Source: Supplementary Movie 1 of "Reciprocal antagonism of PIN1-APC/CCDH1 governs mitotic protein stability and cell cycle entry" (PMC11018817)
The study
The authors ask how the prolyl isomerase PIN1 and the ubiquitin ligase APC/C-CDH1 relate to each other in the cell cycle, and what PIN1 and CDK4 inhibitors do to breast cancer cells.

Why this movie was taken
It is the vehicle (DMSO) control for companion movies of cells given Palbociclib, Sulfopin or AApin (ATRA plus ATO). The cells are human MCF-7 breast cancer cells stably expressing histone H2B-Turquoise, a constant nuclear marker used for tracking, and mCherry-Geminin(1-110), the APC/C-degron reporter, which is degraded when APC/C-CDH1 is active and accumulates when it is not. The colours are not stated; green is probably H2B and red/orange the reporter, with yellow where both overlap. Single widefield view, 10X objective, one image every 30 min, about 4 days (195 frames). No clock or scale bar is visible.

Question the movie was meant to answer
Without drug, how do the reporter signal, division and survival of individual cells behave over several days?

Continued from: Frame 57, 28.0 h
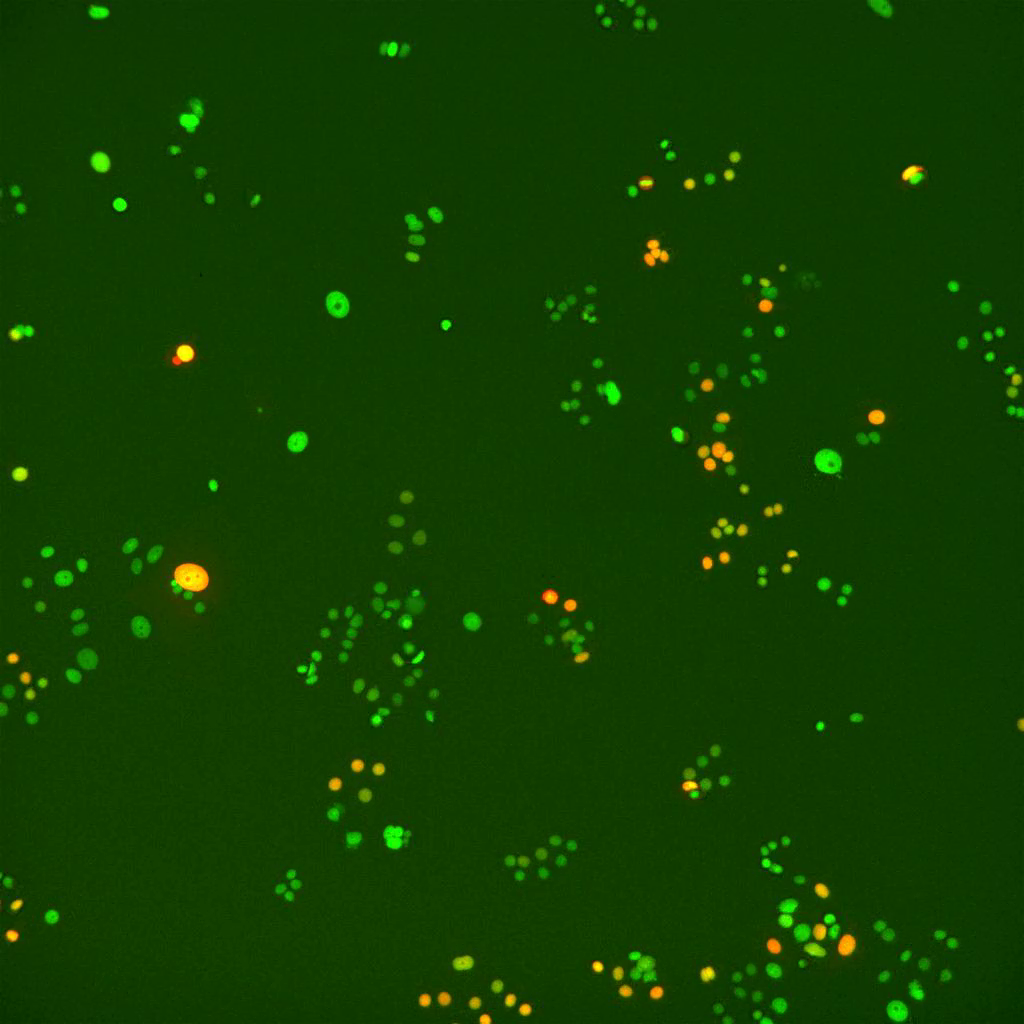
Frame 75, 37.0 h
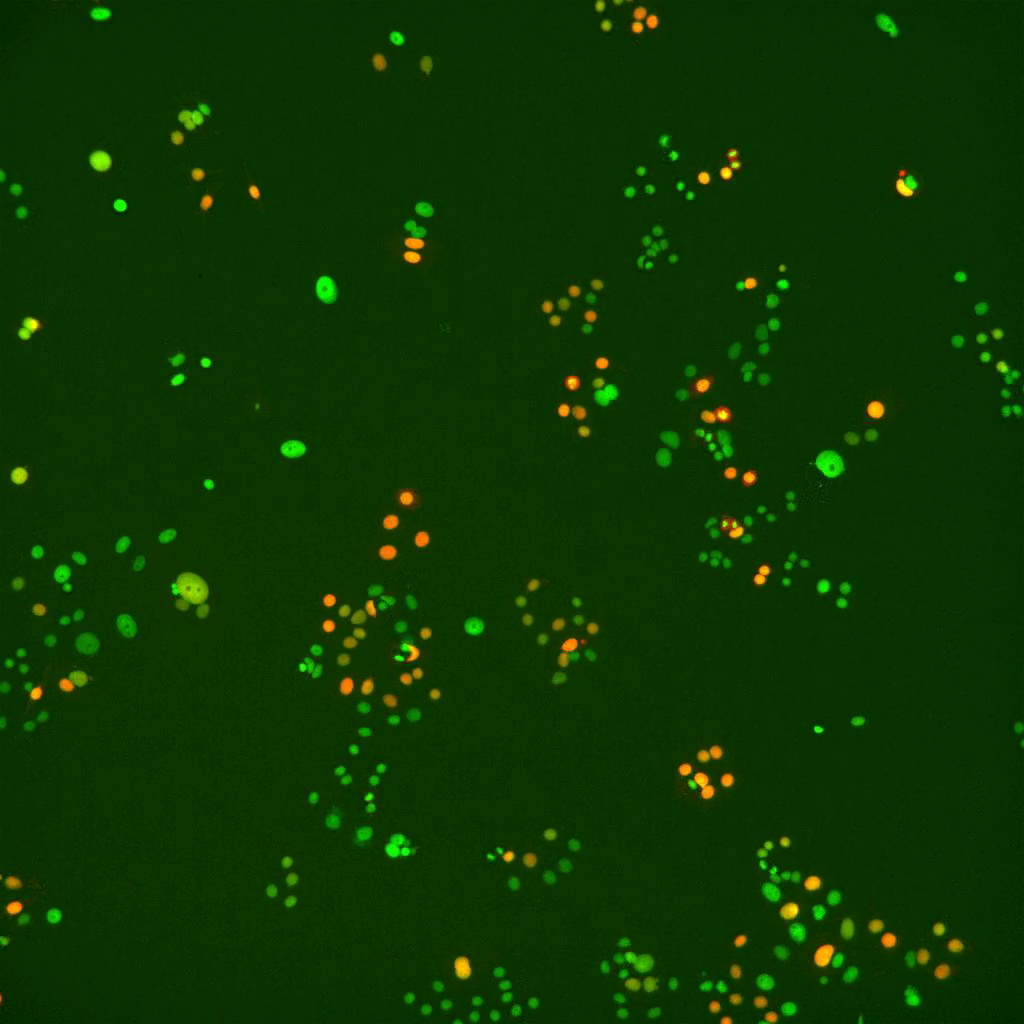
The giant cell is switching APC/C back on without dividing: its reporter, saturated until about 35.5 h, began to fall visibly by 36.0 h and is about half gone at 37.0 h, while H2B is unchanged and still marks one large interphase nucleus with nucleoli. The fall takes hours, unlike the abrupt clearance after anaphase. Several other nuclei did the same: two in the upper-right colony faded at about 30–32 and 31–33.5 h and one at lower right at about 32.5–35 h, each staying single. This points to mitotic skipping, probably through APC/C-CDH1 activation in G2, which in other cells follows DNA damage through p53 and p21 (PMC5418196). Reporter loss alone therefore does not prove mitosis. The giant's two small neighbours are regaining reporter.

An isolated round, reporter-rich cell kept an intact nucleus until 29.5 h, entered mitosis by 30.0 h and gave way to three reporter-low H2B bodies by 32.0 h, so a probable tripolar exit took only about 1.5–2 h. The large cell left as one H2B mass at 28.0 h became two side-by-side nuclei, arguing against death.

Elsewhere the ordinary cycle continues. A column of four cells filled together over 9 h, and much of the crowded colony has refilled about 12 h after its reset. Several reporter-rich families have divided into larger reporter-low groups.

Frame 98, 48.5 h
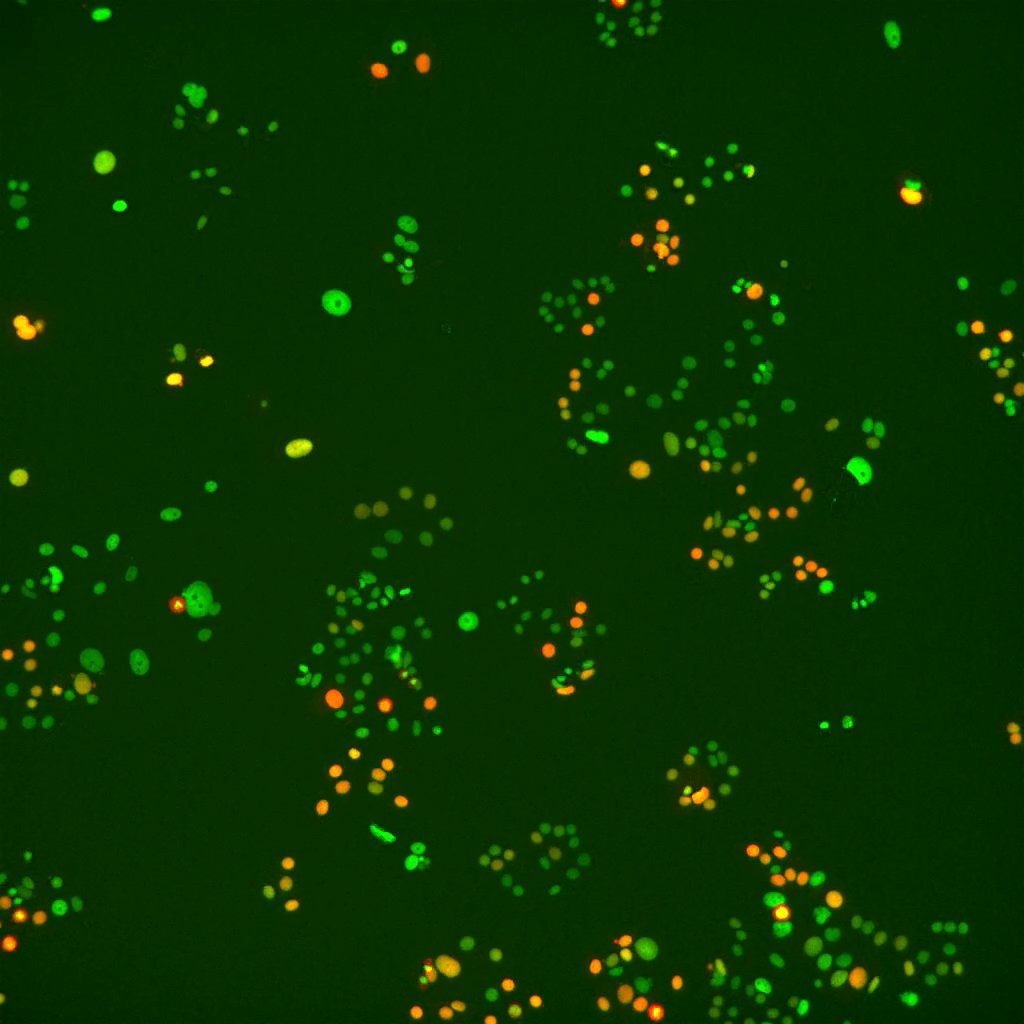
The colonies are completing a second round of APC/C switching, which gives a cycle length. The central colony, reset near 25 h, refilled by about 43 h and has divided cell by cell to mostly reporter-low nuclei again, about 20 h later. The four-cell group above it divided at about 38–40 h; several daughters are now slowly regaining reporter, as expected if APC/C-CDH1 is switching off near S-phase entry.

The giant finished losing reporter by about 39 h and has remained low, with one intact nucleus. That supports a skipped mitosis, but without renewed accumulation there is no sign yet of re-replication. A nucleus in the lower-right colony also faded between about 38 and 41 h without dividing. Of the giant's neighbours from the 27 h division, one divided near 45 h and the other is only now entering mitosis, so probable sisters have cycles of about 18 h and at least 21.5 h.

Relatives can drift: one elongated pair, probably sisters, divided several hours apart. Two of three isolated nuclei, probably the tripolar products, filled with reporter by 43 h and the third is now gaining it, so mis-segregating cells can re-enter S phase. Some isolated, long reporter-low nuclei have also gained reporter, so they were not all permanently quiescent.

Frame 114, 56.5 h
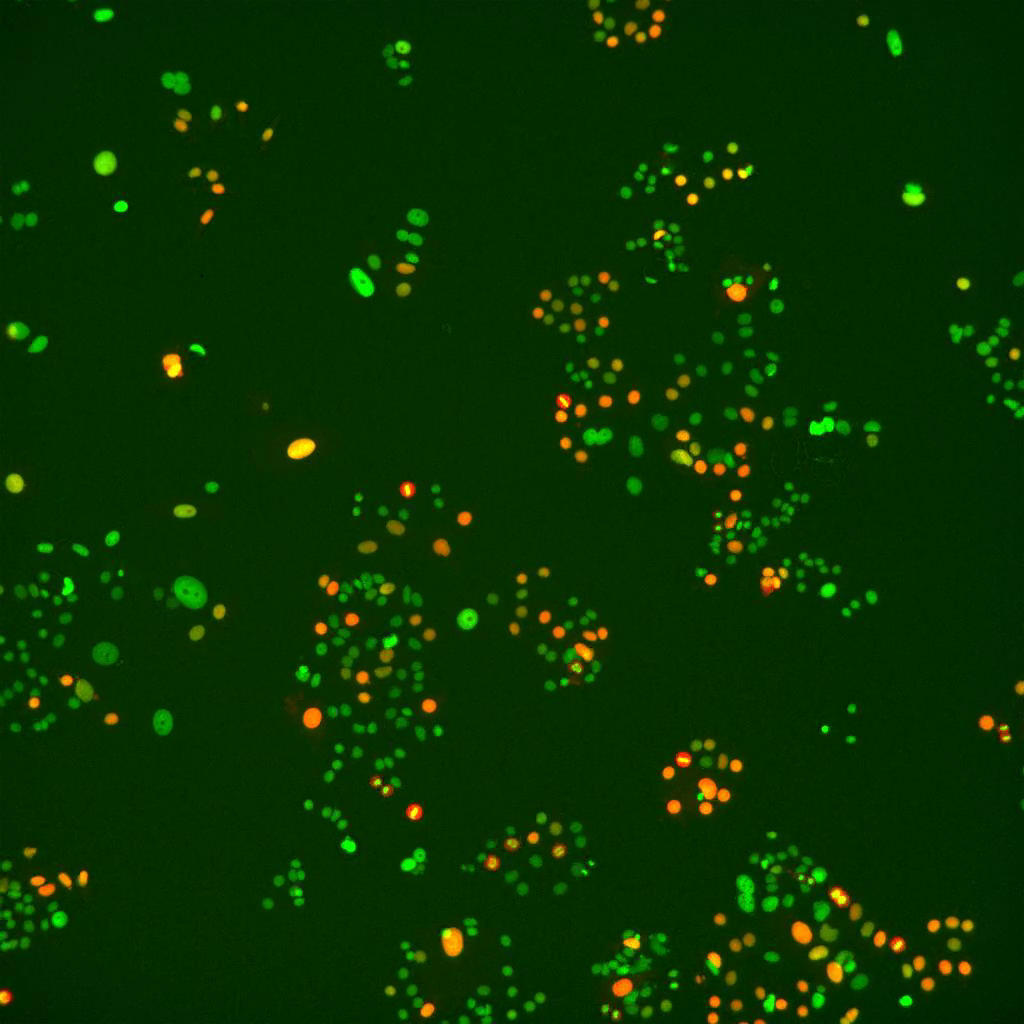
The colonies are proliferating without visible slowing at higher density, each at its own phase. The family below the central colony, reporter-rich at 48.5 h, has mostly divided to small reporter-low nuclei, with its last members still in mitosis; several right-hand families reset too. The eight-cell family above the colony filled gradually, peaked around 54–55 h, and now holds a metaphase plate among new reporter-low nuclei, roughly 15 h or more after its previous round. Meanwhile, the central colony is refilling, so APC/C-CDH1 is switching off for a third round.

The giant remains a single reporter-low nucleus, still without re-replication or division. Its mitotic neighbour left reporter-low nuclei by about 51 h, and two other small neighbours are regaining reporter.

A compact nucleus in an isolated trio lost reporter between 51.0 and 52.5 h but stayed single: another candidate for mitotic skipping, though a failed division between these times is possible. A second trio, by contrast, became five reporter-low nuclei, so those cells divided.

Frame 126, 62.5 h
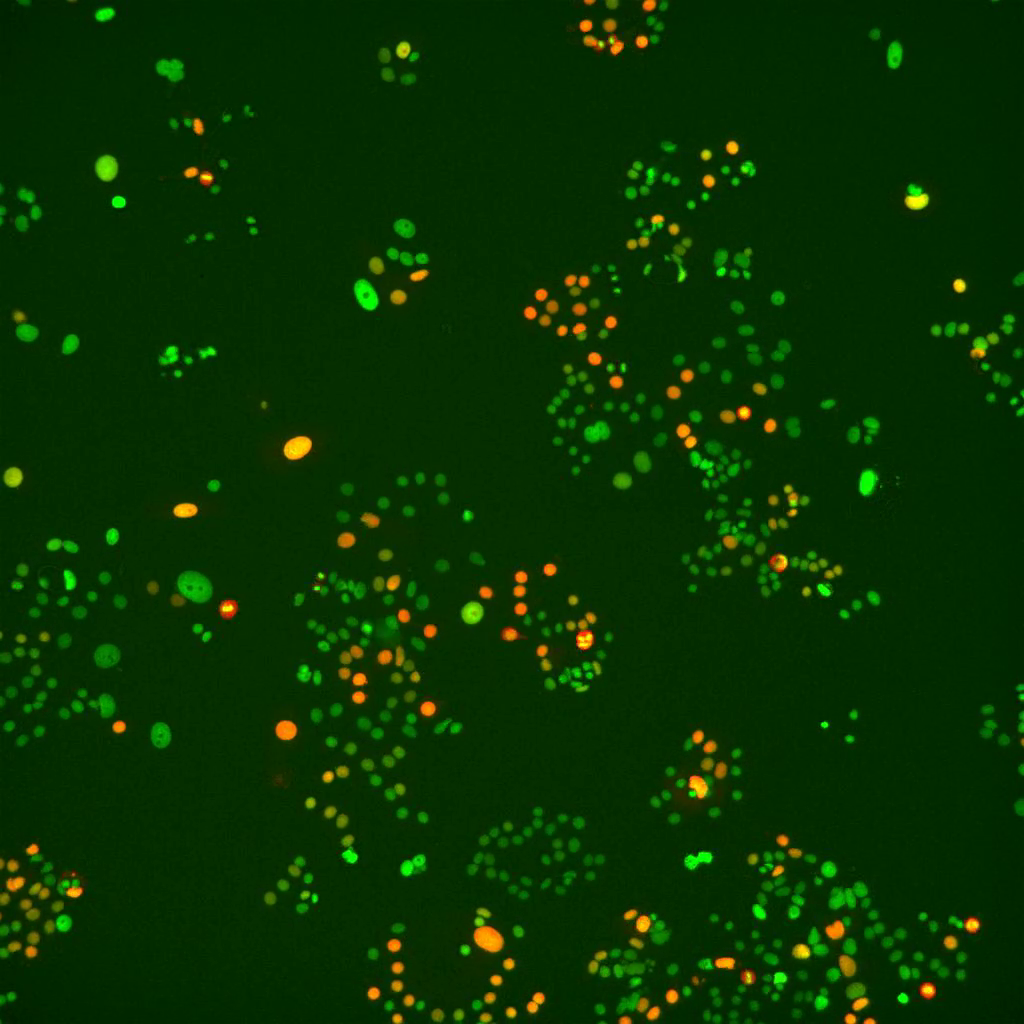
The population keeps cycling at full pace, with families switching APC/C-CDH1 in opposite directions side by side. The ring-shaped family, reporter-rich at 56.5 h, divided cell by cell between about 57.5 and 60 h into mostly reporter-low nuclei, but its large central nucleus is still reporter-rich. In the family below it, the reporter-rich members finished dividing by about 58 h. Four or five reporter-low relatives then passed through condensed plates and chromatid separation at 58.5–61.5 h with almost no reporter, so this family contains members that cycle while expressing it poorly, and its uniformly low signal cannot be read as G1. Meanwhile, several small-nucleus families, including one at the bottom edge, have filled gradually.

Two large cells took longer over mitosis. One in the upper right held a clear plate from 57.5 to 59.5 h, then split its chromatin into two masses at 60.0 h, so delayed but apparently bipolar division is likeliest; the compact bodies around it were there before. In the isolated trio, two adjacent reporter-rich nuclei became one rounded mitotic cell at 59.0 h and left several compact H2B bodies at 61.0–62.0 h, probably a binucleate cell dividing multipolarly, although fragmentation in death is possible.

The giant remains reporter-low and undivided. One small neighbour is at metaphase and another has just divided, about 17 h after the 45 h division, so its arrest still looks cell-intrinsic.

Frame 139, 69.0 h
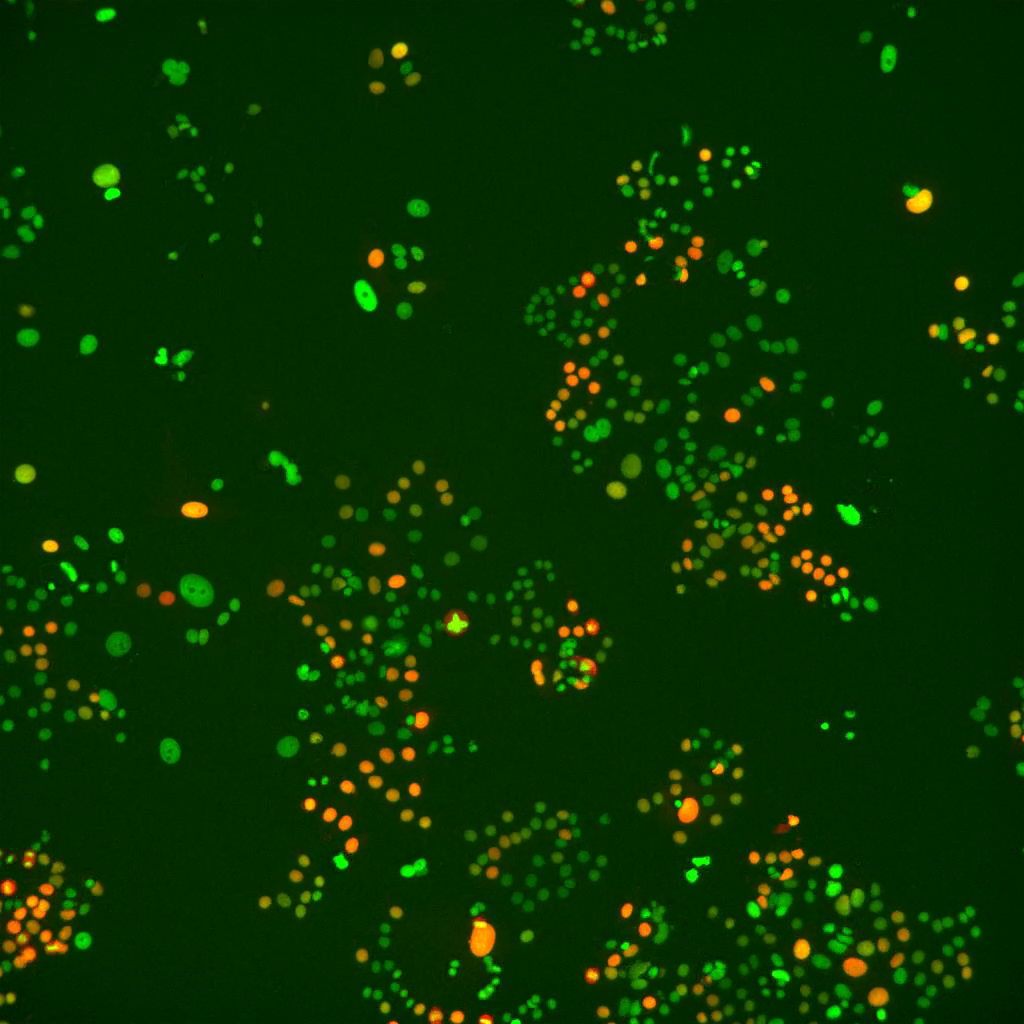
Ordinary families keep cycling, while several large cells leave that route in different ways. One large, isolated nucleus beside the central colony began to dim near 64.0 h and was reporter-low by 66.0 h, remaining a single interphase nucleus with unchanged H2B. This is another clear candidate for mitotic skipping through APC/C-CDH1 activation in G2. An elongated cell instead opened its nuclear envelope at 63.0 h, spreading reporter through its cytoplasm, and stayed rounded until 65.5 h; by 66.0 h it had lost reporter and kept two joined, compact H2B lobes, suggesting failed division or mitotic slippage, with death still possible. A third large cell, with only intermediate reporter, condensed its chromatin by 68.0 h and has shown a four-armed H2B figure since 68.5 h, probably chromosomes on a multipolar spindle; reporter still fills the cell, so exit has not occurred.

By contrast, the ring of small cells at the bottom edge has mostly divided and reset, while its large central nucleus stays reporter-rich. The family that divided at about 55–61.5 h is partly regaining reporter, mainly the members that had carried it before. The giant remains low and undivided; its metaphase neighbour left two reporter-low daughters by 63.5 h, and two other neighbours have gained reporter.

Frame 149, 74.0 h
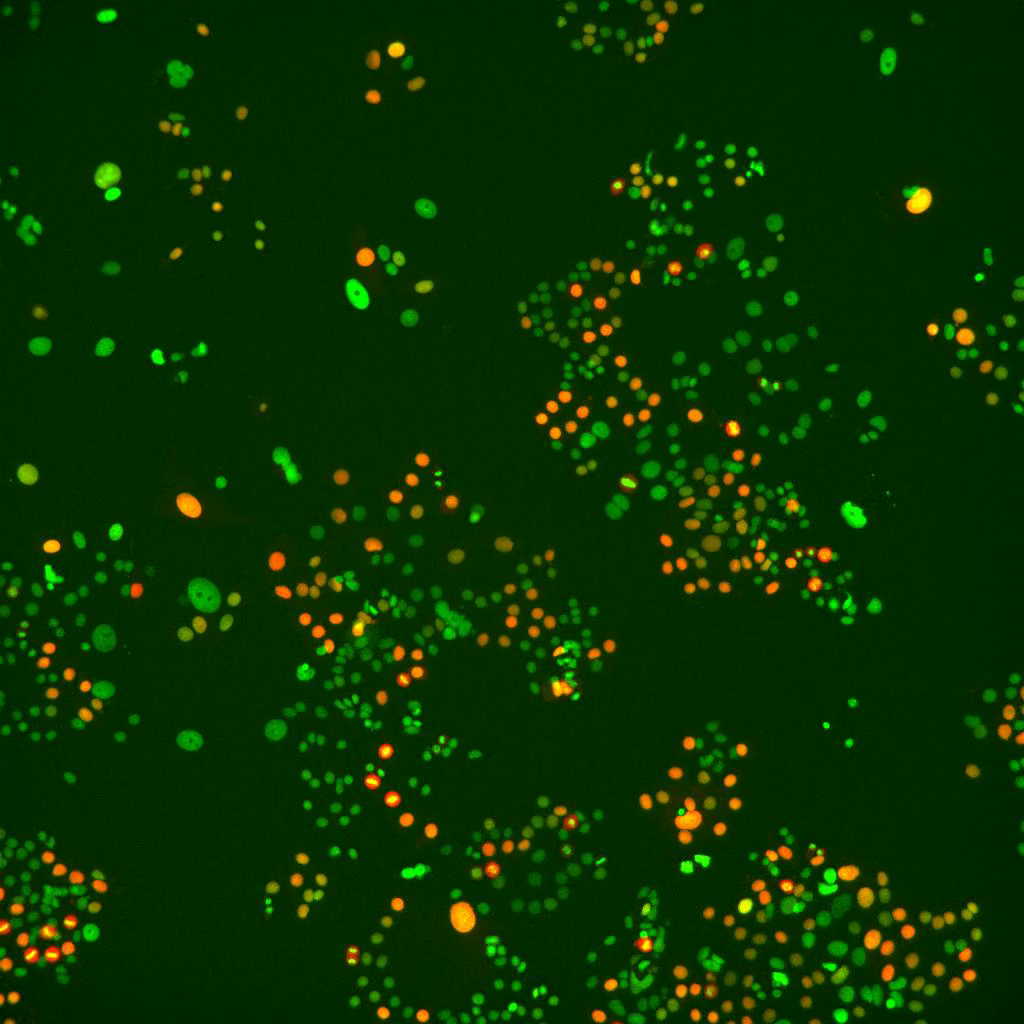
The multipolar mitosis has finished: the cell with the four-armed H2B figure split into four chromatin masses that were already reporter-low at 69.5 h, and their clustered nuclei are still present at 74.0 h. APC/C can therefore reset Geminin within about 30 min despite abnormal chromosome geometry, although the chromosomes were probably missegregated.

The family below it, which divided between about 55 and 61.5 h, is heterogeneous. Its reporter-rich members are now in or entering mitosis, about 17 h after their last division. Others remain reporter-low, but one of these has just formed a chromatin bar with almost no reporter, so poor expression explains the low signal at least as well as prolonged G1 or quiescence. Nearby, a reporter-rich column is dividing in sequence, with three neighbours now rounded together and reporter-low daughters alongside.

Two large cells with only intermediate reporter also entered mitosis, one at 70.5 h, which had divided in two by 71.5 h, and the other now at metaphase, so intermediate signal need not mean early S phase.

The giant stays low and undivided as four small neighbours regain reporter. The large nucleus inside the bottom ring remains reporter-rich without dividing.

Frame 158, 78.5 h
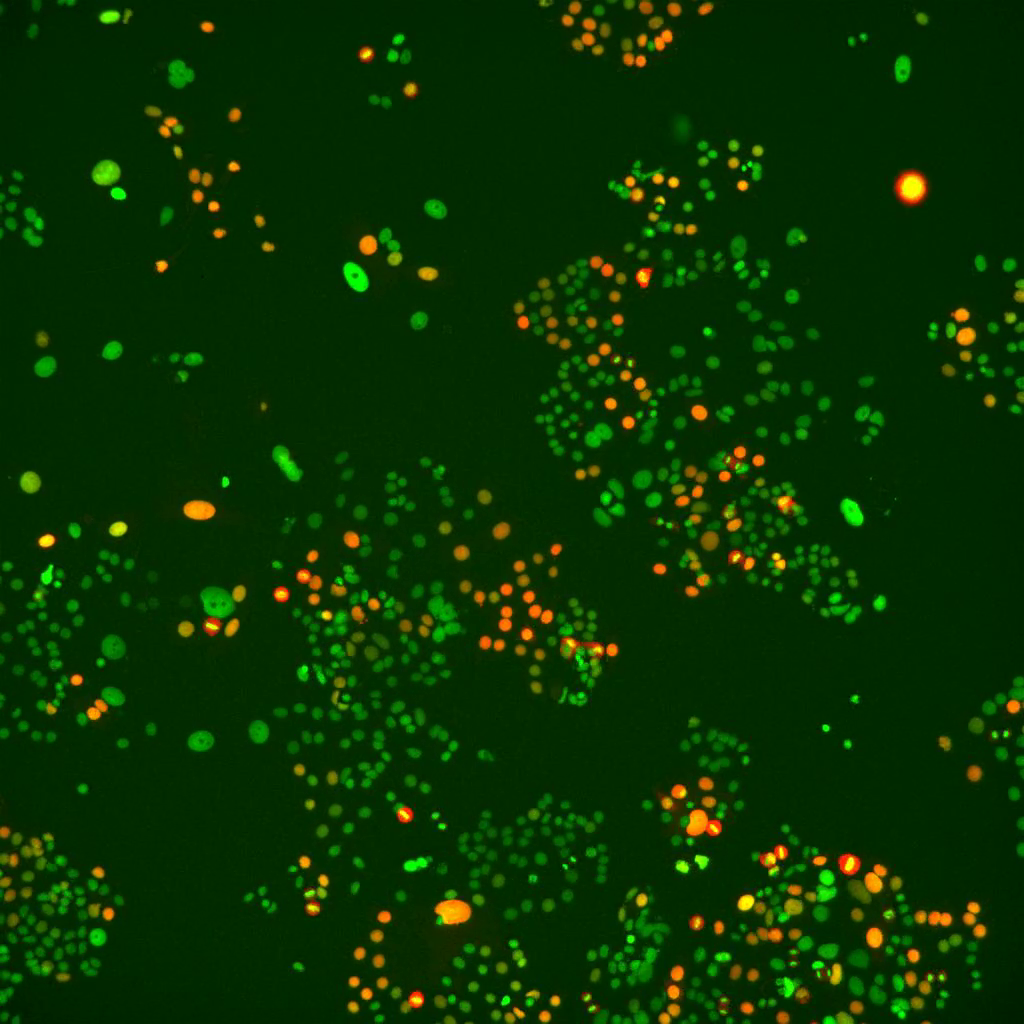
Whole families have finished another APC/C reset while others, two large cells included, are only now entering mitosis. The three rounded cells of the reporter-rich column had left reporter-low daughters by 75.0 h. The last two waited about 3 h longer: one was in anaphase at 78.0 h and has just divided, and the other now holds a metaphase plate. Most of the bottom-left colony's remaining reporter-rich cells divided by about 77 h, but the relatives that had divided earlier are already refilling along its margin. In the family above the bottom ring, the reporter-rich members divided by about 76.5 h; reporter-low members are now condensing and separating chromatin too, so low reporter there does not mean that they left the cycle.

The opposite switch is under way along one side of the bottom ring and in the top-edge family, which have filled with reporter, consistent with APC/C-CDH1 inactivity through S/G2.

The isolated large cell at upper right rounded up by 77.5 h, and its reporter now spreads around compact H2B. Another large cell, in the lower-right colony, has a bright plate. Large cells can therefore still enter mitosis; their exit must be followed. The large nucleus inside the bottom ring remains reporter-rich and undivided, while the original giant remains low beside a neighbour at metaphase.

